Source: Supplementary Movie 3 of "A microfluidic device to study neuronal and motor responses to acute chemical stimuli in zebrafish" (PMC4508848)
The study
The authors build an open microfluidic chip that delivers brief pulses of chemicals to the face of a zebrafish larva held in agarose, while tail movement and brain activity can be recorded.

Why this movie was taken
It is the behaviour-only recording. A 7 d.p.f. larva (HuC:GCaMP3 line according to the methods; no fluorescence is shown) is embedded on a slider with an array of tiny holes (100 µm diameter), its mouth facing the delivery channel and its tail freed from the agarose. Left: camera view through the transparent chip. Labels below: channel 1 (red) citric acid, a sour tastant; channel 2 (blue) water. Right: clock and plot of absolute tail angle in degrees (blue) against time in seconds. Red rectangles mark five 300 ms citric acid pulses, at 5, 10, 15, 20 and 25 s. Recorded at 50 Hz, shown 2x slowed. No scale bar is given. The file ends on a credits slide.

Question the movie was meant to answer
Does the larva move its tail in relation to the citric acid pulses, and if so when and how much?

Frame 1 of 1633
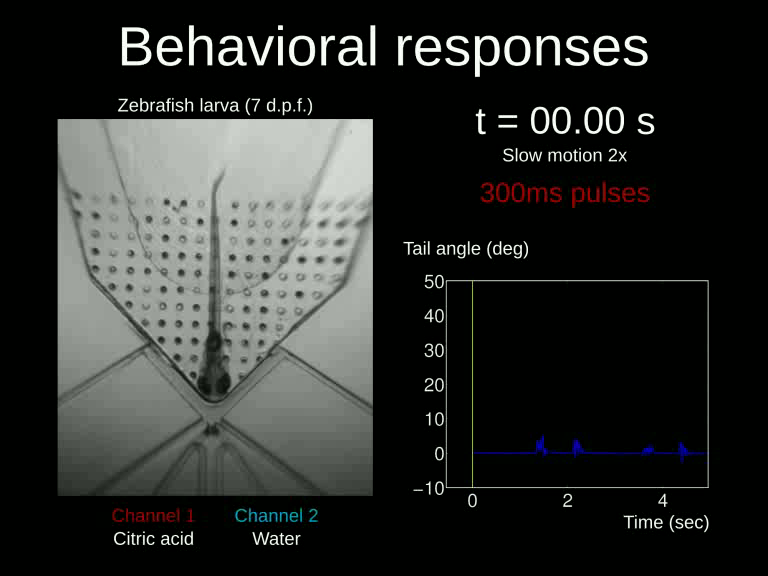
The larva is a complete sensorimotor circuit held by the head, with its motor output left free to read. Its face lies at the tip of the chamber, facing the delivery channel, with the two pigmented eyes at the front and the dark swim bladder behind them. The curved line across the trunk is probably the cut agarose edge, beyond which the tail can swing.

From other work, acid at the face could excite taste cells, solitary chemosensory cells, olfactory neurons and trigeminal endings in the skin. Cranial nerves carry most of these signals to the hindbrain, where reticulospinal neurons can recruit spinal circuits that contract the axial muscle alternately on the two sides. Tail angle therefore reports the end of the pathway, not which sensor fired. Flow sensed by touch or lateral line is a possible confound, which water flow may help to control.

At 0 s the larva is at rest: the trunk is straight, and the slightly bent tail tip fits a resting posture, since the trace reads about zero. The plot, already drawn ahead of the clock, shows four brief movements of about 5° or less before the first acid pulse at 5 s. These are probably weak spontaneous movements, and they set the baseline any acid response must exceed.

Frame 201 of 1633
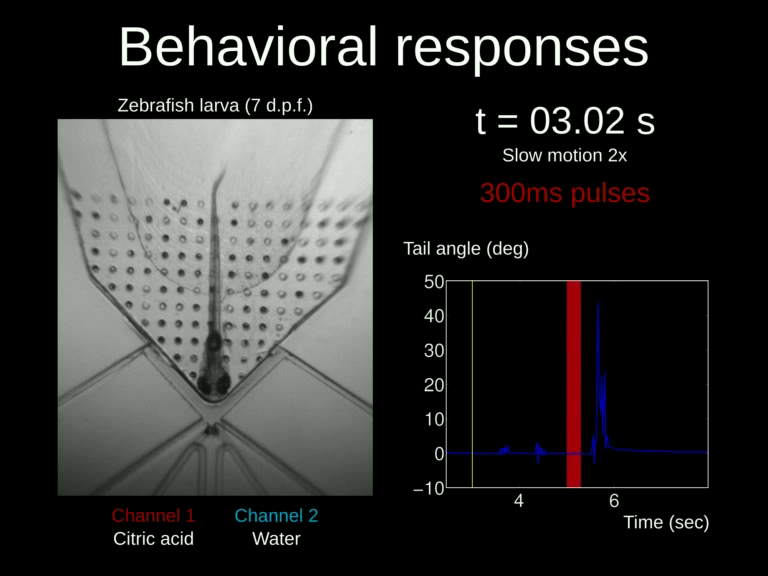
Before any acid arrives, the larva's motor system is quiet apart from brief, weak activity. The trace passes two small movements, at about 1.4 and 2.2 s, each under 0.3 s and no more than about 5°, and the tail is back in its resting posture at 3.02 s. With no acid yet, spontaneous spinal or brainstem drive probably causes them, recruiting few axial motor neurons.

The plot, drawn ahead of the clock, now reveals the first response still to come. The tail stays still during the 5.0-5.3 s pulse, starts moving near 5.5 s, peaks at about 44° and shows smaller peaks up to about 24° before ending by 5.9 s. That is far larger than baseline. A delay of roughly 0.5 s is much longer than the few milliseconds of a Mauthner-driven escape in other work; acid transport, sensory transduction and central processing could all contribute. One response cannot yet separate acid from the flow switch or chance.

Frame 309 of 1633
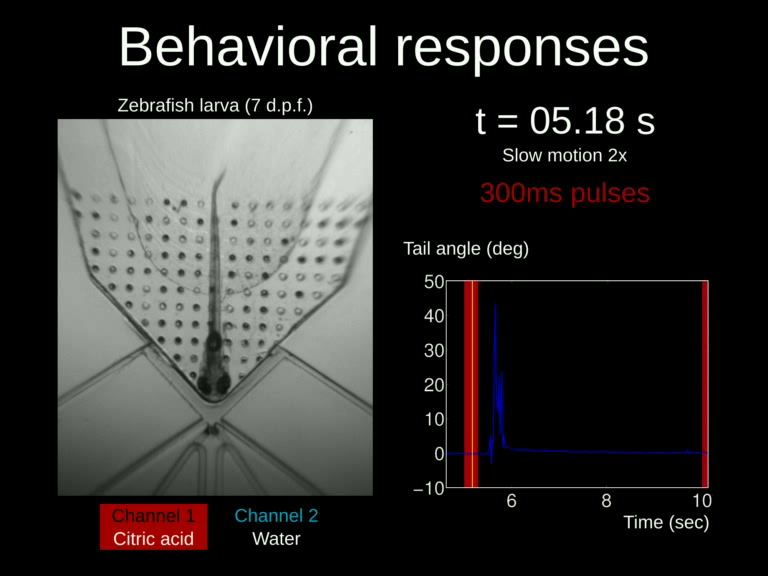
The larva is now being given the first acid pulse, but its motor circuit has not responded: at 5.18 s, with the citric acid channel on, the tail holds its resting posture and the trace is flat. Acid cannot be seen in this view, but in the companion dye recording of this kind of chip the stream reached the face about 32 ms after the valve opened. Acid has therefore probably been at the face for about 0.15 s, and most of the silence so far is more likely sensory transduction and central processing than delivery.

The tail has been quiet since two weak movements near 3.7 and 4.4 s, so acid does not interrupt a bout already under way. The second of these runs between about +3° and −2°, as expected if spinal circuits drive the axial muscle of the two sides in alternation. At 4.40 s the tail is caught slightly over toward the side its tip curls to, which fits the negative swing, so the trace probably keeps the sign of the bend.

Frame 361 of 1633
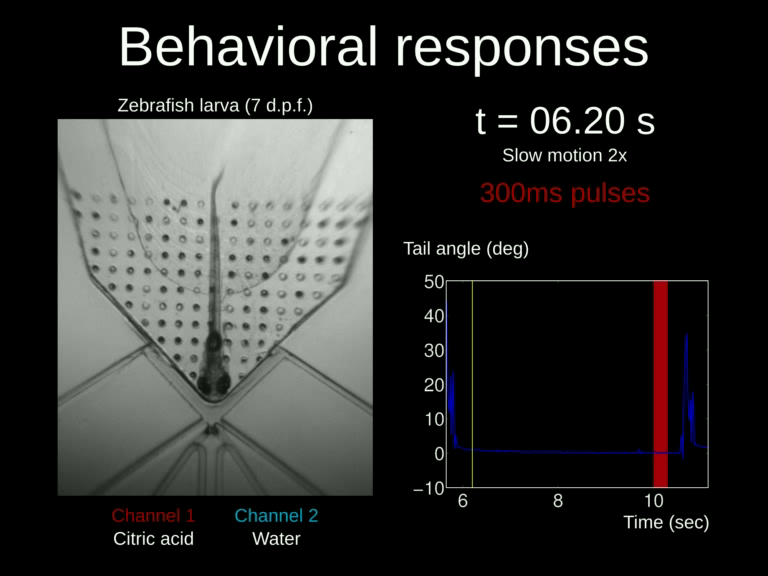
The larva's spinal circuit has now produced its first strong movement after acid, a brief bout rather than a sustained bend. The tail is still at rest at 5.48 s, about 0.2 s after the pulse ends, and is moving by 5.54 s. At 5.66 s, near the roughly 44° peak, its free caudal part is thrown away from the side its tip curls toward at rest, while the embedded trunk stays straight. It is still on that side, less strongly, at 5.72 and 5.78 s, so axial muscle there is probably contracting more strongly, as in a turn. By 5.84 s the tail is almost back at rest, and only about 1° of offset remains at 6.20 s.

The trace dips only briefly to about −2° before the large peak and stays above zero between the later ones, so the rhythm rides on a one-sided bend, although 50 Hz could miss fast opposite beats. The delay of about 0.5 s far exceeds the less than 13 ms of Mauthner-driven startles (PMC8272403) and the roughly 0.03 s that dye takes to reach the face in the companion recording. Sensory transduction and central processing probably fill most of it. Because the bout begins only after acid shuts off, the switch in flow could also be the trigger.

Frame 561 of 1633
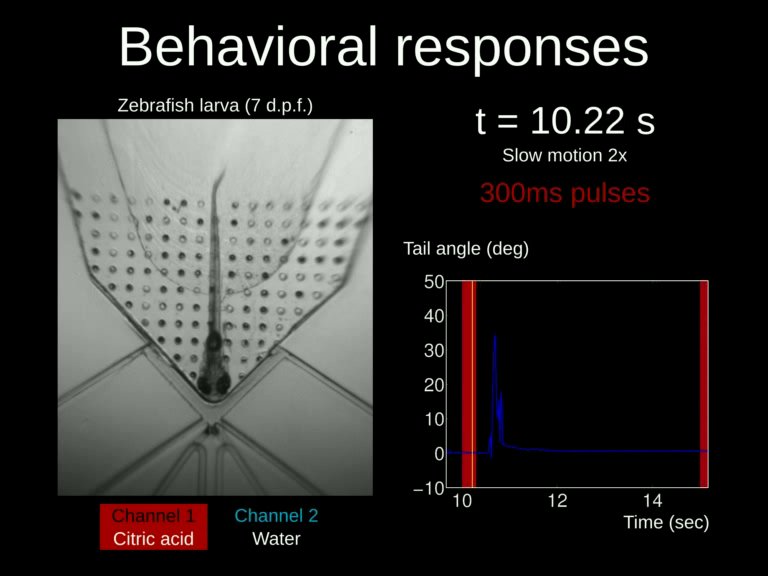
The larva's motor circuit has gone quiet and stayed available: one strong bout did not lead into continued swimming or struggling. From 6.20 s to the second pulse the tail keeps its resting posture, the last 1° of offset fades, and the trace shows only a blip of under 1° near 9.7 s. There were four weak movements in the 5 s before the first acid pulse, so spontaneous drive may be reduced after the response, but counts this small could differ by chance.

At 10.22 s citric acid is on again and the tail is still, repeating the silent period seen during the first pulse. The plot ahead shows the coming bout's later peaks reaching only about 18°, with just a slow fade of about 2° afterward until the 15 s pulse. The smaller second response could reflect sensory adaptation or early habituation, but two bouts sampled at 50 Hz cannot show a trend.

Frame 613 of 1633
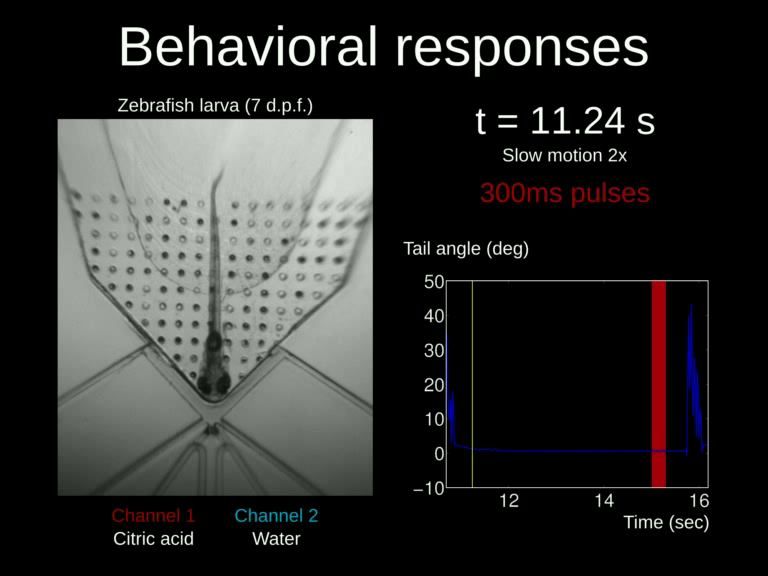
The larva's motor circuit has produced its second strong bout, again brief and after the acid has shut off. The tail is still at rest at 10.52 s. By 10.70 s, near the roughly 35° peak, its free part is bent away from the side its tip curls toward at rest, while the embedded trunk stays straight. It is nearly back at rest by 10.88 s, with only 1° or so of offset at 11.24 s. Axial muscle on the bent side probably dominates that large bend, and such a quick return suggests the spinal drive stops within about 0.3 s.

The plot ahead shows the third response reaching about 43°, so the weaker second bout was not the start of a steady decline, which weakens the habituation idea. The third starts near 15.75 s, about 0.75 s after pulse onset rather than 0.5 s. That variable delay fits a central circuit building toward a movement threshold better than the tail being passively pushed by flow, although acid delivery could also vary.

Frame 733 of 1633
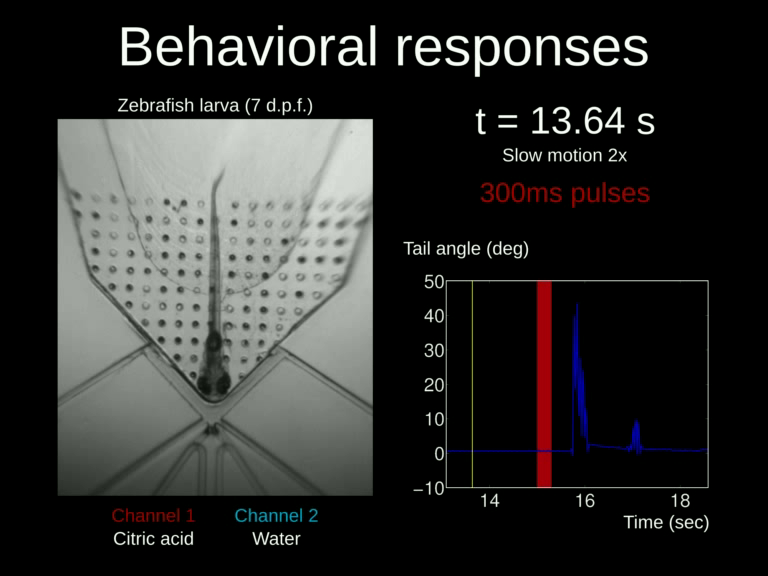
The larva's motor circuit stays silent between pulses: from 11.24 to 13.64 s the tail holds its resting posture, and the last degree or so of offset fades by about 12 s. The trace then lies flat at just under 1°, without even the weak movements seen before the first acid pulse. A second quiet gap strengthens the idea that spontaneous drive falls after a strong bout, although settling with time would look the same. If water bathes the face between pulses, as is likely, steady flow alone does not trigger movement here; a change in flow still could.

The plot ahead shows the third bout's peaks falling from about 43° to 13° within roughly 0.3 s, as if spinal drive fades. A separate bout of about 10° follows near 17.1 s, nearly 2 s after the acid shuts off. It is larger than the early weak movements, so it may reflect lingering arousal or leftover acid, but a spontaneous movement remains possible.

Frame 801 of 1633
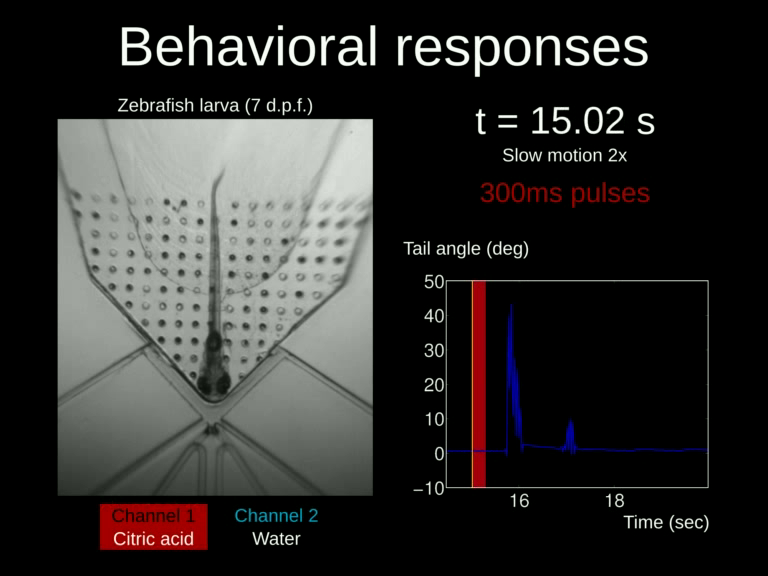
The larva's motor circuit is still silent as the third acid pulse begins. From 13.64 to 15.02 s the tail holds its resting posture and the trace stays flat at just under 1°. The pulse has been on for only 0.02 s, so this stillness says nothing yet about the acid response. It does show that the larva makes no visible movement in anticipation, although two pulses 5 s apart would have given it little chance to learn the timing. The coming bout will start from rest, as the first two did, so ongoing movement cannot explain its longer delay; unseen differences in neural excitability or acid delivery still could.

After the small bout near 17.1 s, the plot ahead stays near 1° until almost 20 s, with ripples well under 1°. Any extra arousal behind that bout therefore seems short-lived, at least in motor output.

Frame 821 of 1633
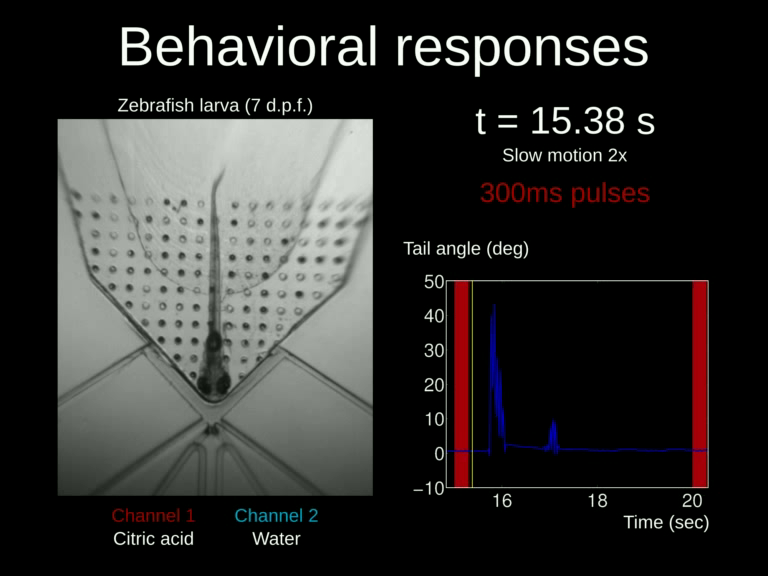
The larva's motor circuit stays silent through the whole third acid pulse and just beyond it. From 15.02 to 15.38 s, 0.08 s after the acid shuts off, the tail holds its resting posture and the trace stays just under 1°. Any sensory activity the acid has started is therefore still hidden, either in the chemosensory and trigeminal neurons or in hindbrain circuits that have not yet recruited the spinal cord. Slow delivery is a poor explanation, because in the companion dye recording the stream reached the face about 32 ms after the valve opened and left it about 17 ms after it closed. If acid behaves like the dye, it has already come and gone, and the coming command must outlast the stimulus in the nervous system.

Neither edge of the pulse jolts the tail or triggers a fast startle, which weakens a direct mechanical effect of valve switching. A slower response to changed flow remains possible, particularly because the water label does not light when acid stops, so the movie does not confirm what then bathes the face.

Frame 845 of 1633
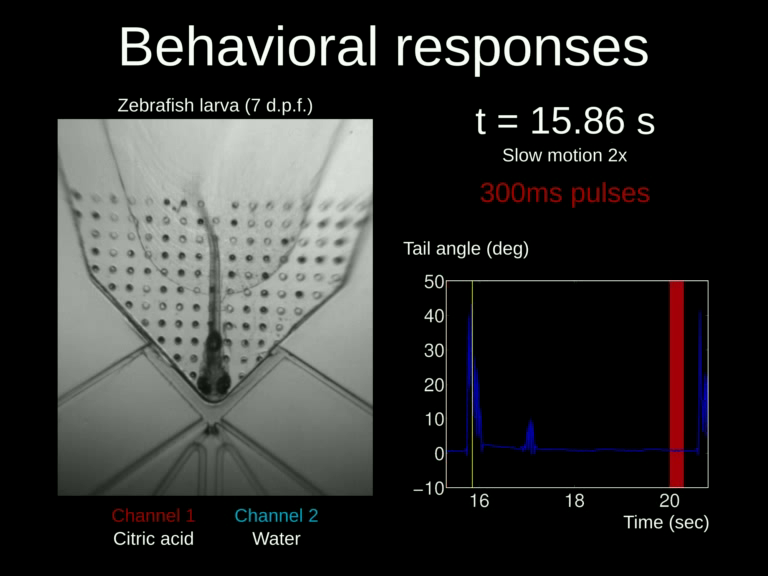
The larva's motor circuit has now released its third strong bout, again starting from complete rest well after the acid has shut off. The tail is still through 15.62 s and begins to move at about 15.74 s. By 15.80 s its free part is bent to the same side as in the second bout, away from the side toward which the tip curls at rest. It is bent that way again at 15.86 s, close to the roughly 43° peak, while the embedded trunk barely moves.

The silence followed by abrupt movement suggests that descending hindbrain drive recruits the spinal circuit once a threshold is crossed. The repeated direction fits stronger axial contraction on one side, like a turn, but uneven acid delivery or a built-in left-right bias of the fish could explain it. Faster opposite beats could still fall between samples.

The plot ahead shows a fourth response starting near 20.6 s and reaching about 41°. Its delay of about 0.6 s shows that latency does not simply lengthen with each pulse.

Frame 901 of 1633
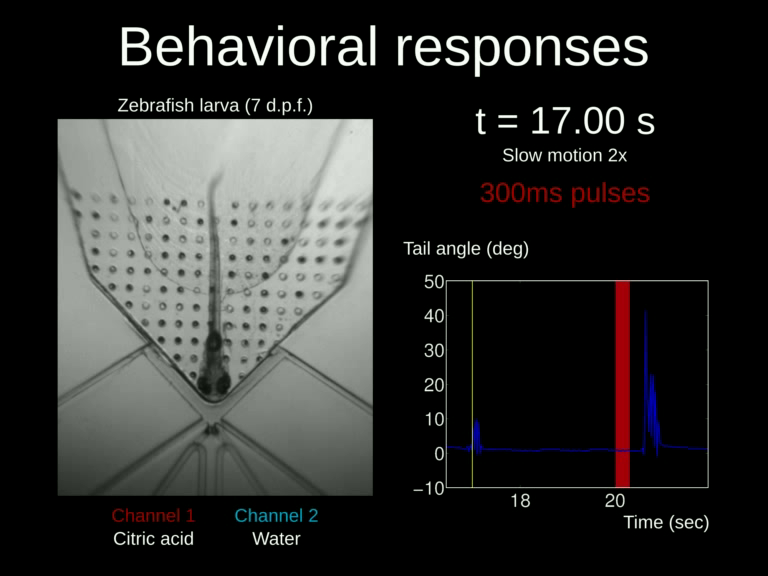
The larva's spinal circuit ended its third strong bout and, after less than a second of rest, is now starting a weaker one with no new pulse. At 16.04 s the caudal tail is still moving but close to the body axis. By 16.28 s it is back in its resting posture, so the strong bout lasted only about 0.35 s. The roughly 2° offset, which lies on the side of the bend, then fades to near 1° by 16.82 s, probably as muscle tone or tissue settles. At 17.00 s the tip blurs as movement resumes.

This second bout begins about 1.6 s after the acid shut off. The tail is already shifted slightly to the same side as in the acid bout, so the left-right asymmetry persists even when the drive is weak, which fits a small turn better than a balanced forward swim. Lingering arousal and spontaneous activity are possible causes. Residual acid is less likely, because dye clears from the face within about 20 ms of valve closure in the companion recording, unless some stays trapped in the mouth or nostrils.

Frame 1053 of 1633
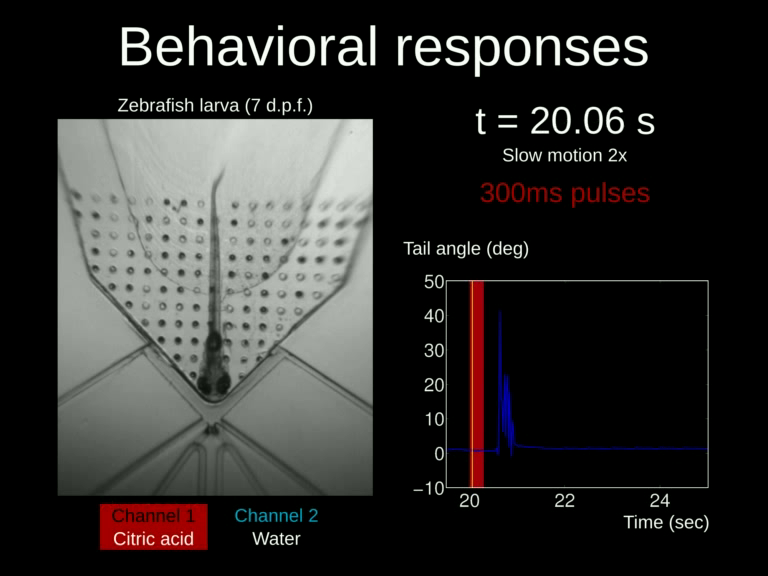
The larva's motor circuit drops its weak late bout quickly and is at rest again when the fourth acid pulse begins. The bout peaks near 10° at about 17.1 s and ends by about 17.2 s. The tail caught at 17.06 and 17.12 s is again on the side of the acid bends, and the trace falls no lower than about zero between peaks. The weaker spinal drive is therefore still mostly one-sided, whether because the same turning command is repeated or because this fish or its mounting has a left-right bias.

From 17.48 s the tail keeps its resting posture with the trace near 1°, so that bout did not open a longer period of swimming. Neither of the first two acid responses was followed by such a bout, so it is not a regular part of the response; it was probably spontaneous or a chance effect of arousal. At 20.06 s the citric acid has been on for only 0.06 s, barely longer than the stream needs to reach the face, so it is too soon to judge a response.

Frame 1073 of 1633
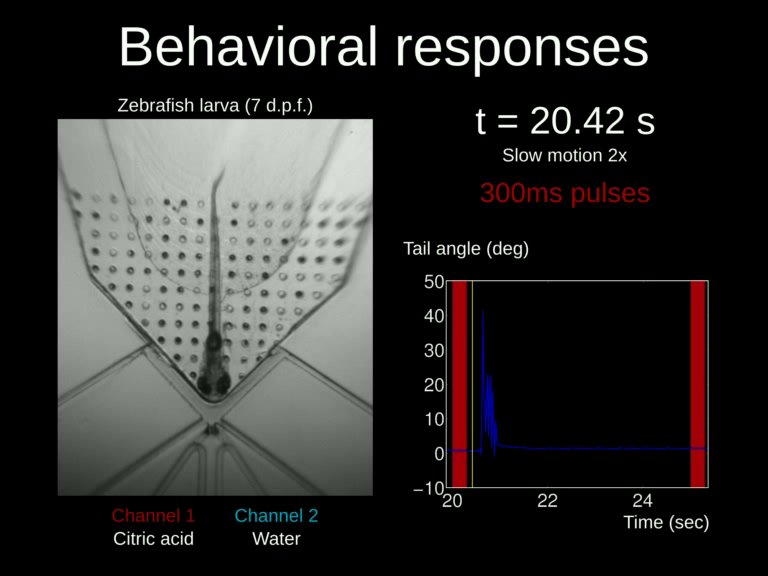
The larva's motor circuit stays silent through the fourth acid pulse and into the gap after it. From 20.06 to 20.42 s, about 0.12 s after the acid shuts off, the tail holds its resting posture and the trace stays just under 1°. Neither edge of the pulse evokes a jolt, so the onset and offset of flow are again poor candidates for a direct push or a fast startle.

If acid washes away as fast as dye does in the companion recording, within about 20 ms of valve closure, the face is already clear of it. Whatever will move the tail is then probably carried by unseen activity in sensory neurons or hindbrain circuits that has not yet recruited the spinal motor neurons. That is the fourth pulse to pass without movement while acid is on, so the silent delay is a regular part of the response, even though this recording cannot show which neurons hold the signal during it.

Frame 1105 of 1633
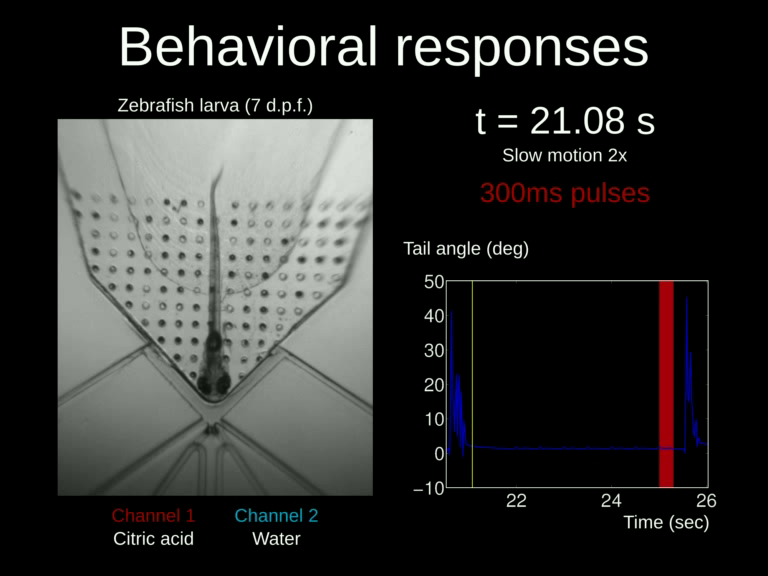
The larva's motor circuit has released its fourth strong bout and shut it off again within about 0.4 s. The tail is still at rest at 20.54 s. By 20.66 s, near the roughly 41° peak, its free part is bent to the same side as in the second and third bouts. It is on that side again at 20.78 and 20.84 s, during the smaller peaks, and back in its resting posture by 20.96 s, with about 2° of offset fading.

The trace between these peaks mostly stays above zero, so the spinal rhythm seems to ride on a one-sided bend. That fits stronger drive to one side's axial muscle, as in a turn, although beats to the other side could be missed at 50 Hz.

The plot ahead shows the fifth response starting near 25.55 s and peaking at about 46°, the largest of all. Every pulse is thus followed by a strong bout within about 0.5-0.75 s of its onset, without habituation, though acid and flow change remain unseparated.

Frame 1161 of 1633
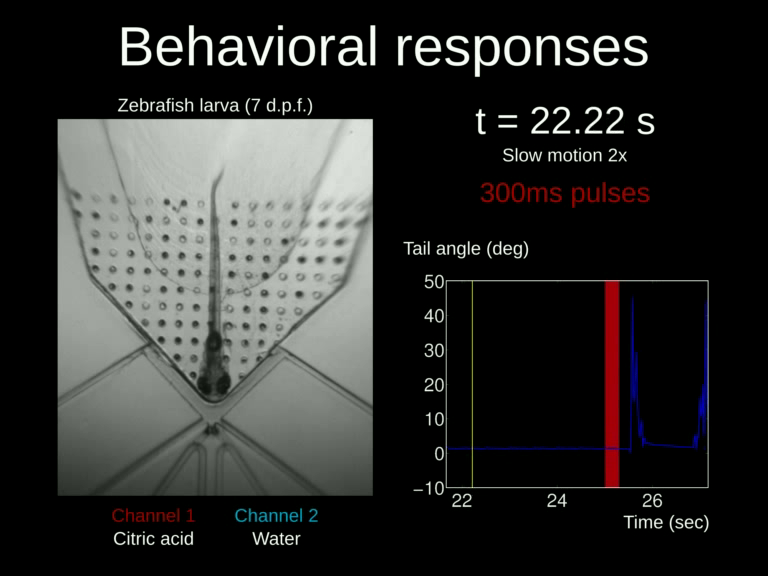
The larva's motor circuit has returned to rest after the fourth bout: the tail holds its resting posture from 21.08 to 22.22 s while the offset fades from about 2° to just over 1°. The early part of that fade takes several tenths of a second, far slower than the bout itself, so it probably reflects muscle tone or tissue elasticity settling rather than renewed spinal drive.

The plot ahead now shows a second bout after the fifth response, starting near 26.9 s and climbing through smaller peaks to about 44° by 27.1 s. It begins about 1.6 s after acid shuts off, much like the late bout after the third pulse, and also builds rather than opening with its largest peak. That repeat weakens my earlier view that the late bout was probably chance; residual acid or lingering arousal could occasionally trigger another swim. Two cases remain few, and a spontaneous strong bout is still possible.

